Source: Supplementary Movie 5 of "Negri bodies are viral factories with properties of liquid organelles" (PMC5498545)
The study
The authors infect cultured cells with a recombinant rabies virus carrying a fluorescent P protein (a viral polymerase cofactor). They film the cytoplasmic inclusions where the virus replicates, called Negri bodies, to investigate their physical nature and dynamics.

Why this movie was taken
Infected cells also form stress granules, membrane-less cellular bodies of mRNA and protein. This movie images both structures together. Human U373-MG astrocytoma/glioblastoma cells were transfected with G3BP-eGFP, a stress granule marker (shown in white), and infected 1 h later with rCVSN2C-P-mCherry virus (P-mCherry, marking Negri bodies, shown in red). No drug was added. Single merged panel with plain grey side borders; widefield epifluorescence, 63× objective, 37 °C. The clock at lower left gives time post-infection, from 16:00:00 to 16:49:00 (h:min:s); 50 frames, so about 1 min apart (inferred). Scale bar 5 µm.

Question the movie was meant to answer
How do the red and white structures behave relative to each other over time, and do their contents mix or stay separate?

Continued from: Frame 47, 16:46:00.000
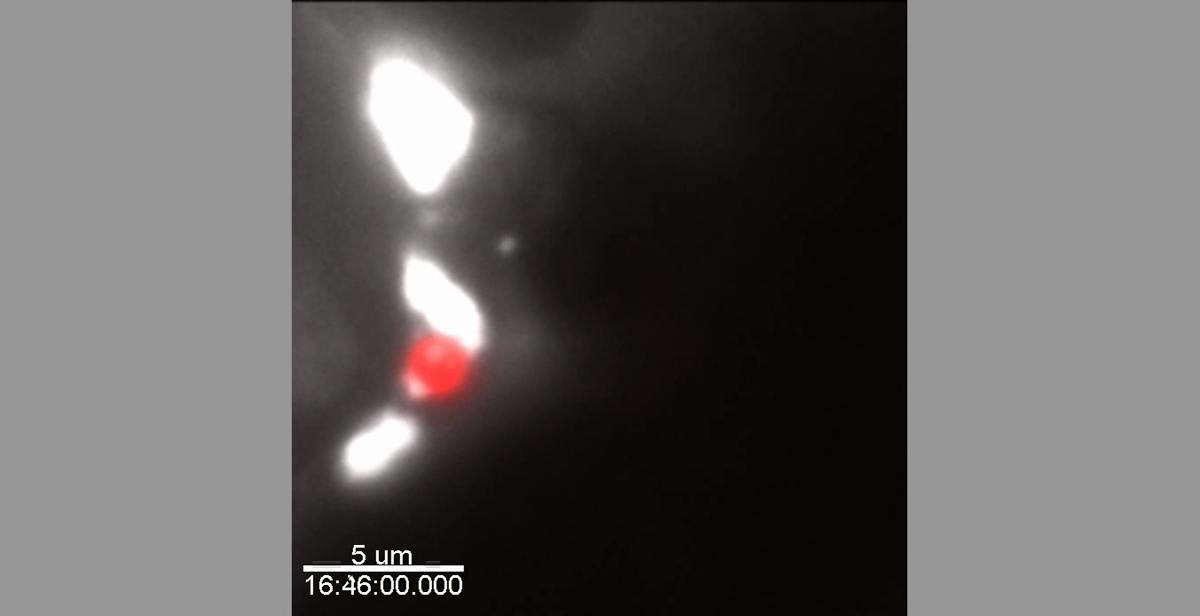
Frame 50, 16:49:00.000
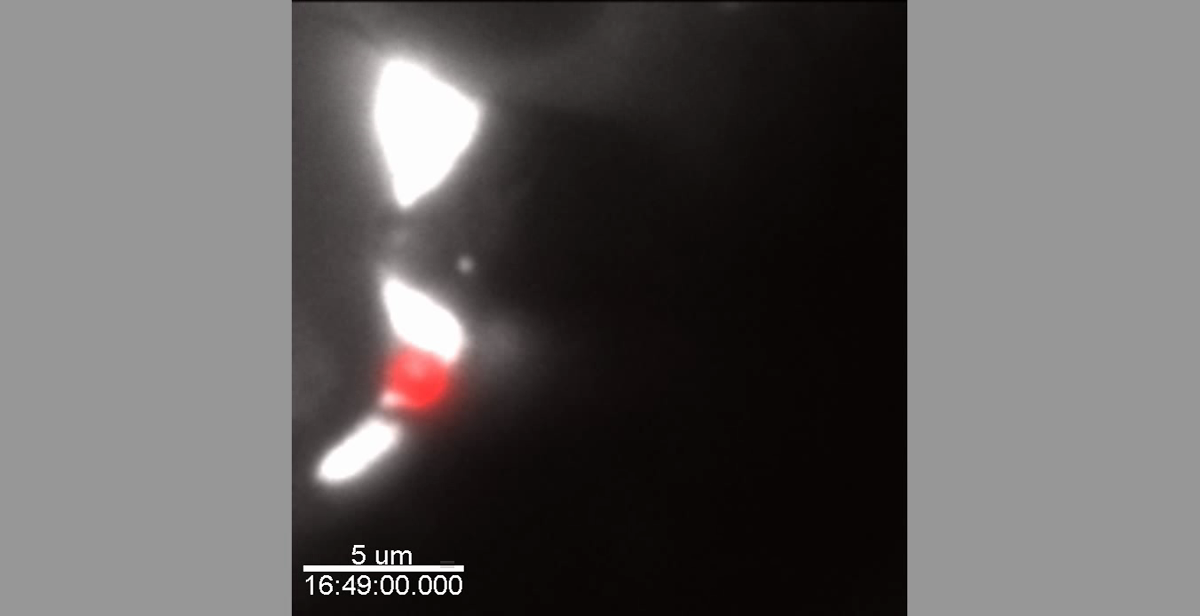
The host granules are still being reshaped as the movie ends, and the Negri body remains a separate phase. The fused granule stretches to about 3.6 µm by 16:48, then shortens to 3.1 µm at 16:49, tapered at its free end and broader against the Negri body. The Negri body's free edge blurs and G3BP haze over it grows, most on the side under the granule. Focus loss and overlap with the slanting granule probably explain this, since no broader mixing of the markers follows. The largest granule becomes triangular and points toward the fused granule's taper, with faint G3BP between them. Their gap does not close, so a shared pull is more likely than imminent fusion. Beyond the Negri body's far pole, the rod-like granule lengthens and narrows. Its end nears the attached G3BP focus without visibly joining it, and the lone focus also comes closer without fusing.

Over 49 minutes, stress granules probably fused with one another, while P-mCherry and bulk G3BP stayed apart despite continuous contact, as expected of immiscible condensates. The persistent specks over the Negri body remain unresolved in depth, and saturation could hide weak P in granules. Selective exchange is still possible: other rabies work finds viral mRNA, but not genomic RNA, in stress granules (PMC5066959). RNA is unlabelled here.

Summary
Two membrane-less bodies share this infected cell's perinuclear cytoplasm: P-mCherry-rich Negri bodies, where rabies virus makes RNA, and G3BP-rich stress granules, host stores of stalled mRNA. Infection probably triggered the granules, since in other work G3BP-eGFP stays diffuse in these cells without virus (PMC5066959), though overexpression could contribute.

At 16:00 the large Negri body already touches a granule, and this contact lasts through 16:49 while both travel about 11 µm, at first visibly with the nucleus. The Negri body deforms only mildly, from round to slightly oval within minutes and back to nearly round by 16:35. Stress granules remodel far more. The largest early granule forms a waist, then two lobes by 16:28; its bridge dims at 16:30 and recovers at 16:31, partly perhaps through focus, before it leaves view. A second very large granule instead smooths a notch away within about three minutes (16:26–16:29). Two small foci join at 16:24–16:26, and their product probably fuses with the Negri-associated granule at 16:33–16:42. The fused body then stretches rather than rounds, and other late granules become angular or rod-like, so surface tension alone does not set their shape; cytoskeletal or cytoplasmic forces probably contribute. Stress granules thus behave as deformable condensates that appear to join their own kind, as live imaging of rabies-infected cells also found (PMC5066959), but not the viral phase.

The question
The two structures stay in close, lasting contact without visible bulk mixing. The large Negri body and its granule keep a sharp boundary at 16:00, 16:17, 16:28 and 16:39. From about 16:45 the Negri body is blurrier and paler, most on the side under the granule, probably from focus and overlap, but the two remain distinct. Probable granule fusion (16:33–16:42) beside this boundary makes the separation more telling. The small P-positive body also stays unmixed until it leaves view, and a tiny P-positive spot leaves another granule's side after several minutes without visibly merging.

The movie answers clearly for the bulk markers, but only partly for contents. Saturated granules could hide weak P, G3BP specks over the Negri body are unresolved in depth, RNA is unlabelled, and this is one cell.

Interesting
First, G3BP foci stay at the Negri body's far pole and over its interior from the first minutes. These could be small stress granules wetting the viral surface, or G3BP enclosed within it. Confocal work on rabies-infected cells found enclosed G3BP foci where P was scarcer, some with viral RNA (PMC5066959), so enclosure is likely for the interior specks. Here P is too near saturation to show such a dip. Unsaturated confocal z-stacks with viral-mRNA labelling, plus single-colour controls for bleed-through, would test this.

Second, stress granules deform much more than the Negri body in the same cytoplasm. The granules may have lower surface tension or stronger cytoskeletal attachment; other work suggests microtubules can deform stress granules (PMC9106579). Size may matter as well, because a Negri body about 5 µm wide in another movie of this study is angular too. The difference is clear here, but its cause is a guess. Nocodazole or latrunculin with labelled microtubules or actin, FRAP of both markers, and comparison of size-matched bodies would help.

Third, the large Negri body and its granule remain paired for 49 minutes despite drift and remodelling. This could mean adhesion, perhaps through viral mRNA passing between them, or merely confinement beside the nucleus; I am moderately sure they are attached. In other work viral RNA still reached stress granules after nocodazole (PMC5066959), so such transfer would not need microtubules. Live viral-mRNA imaging and contact statistics against randomised positions, with G3BP knockout for function, would test it.

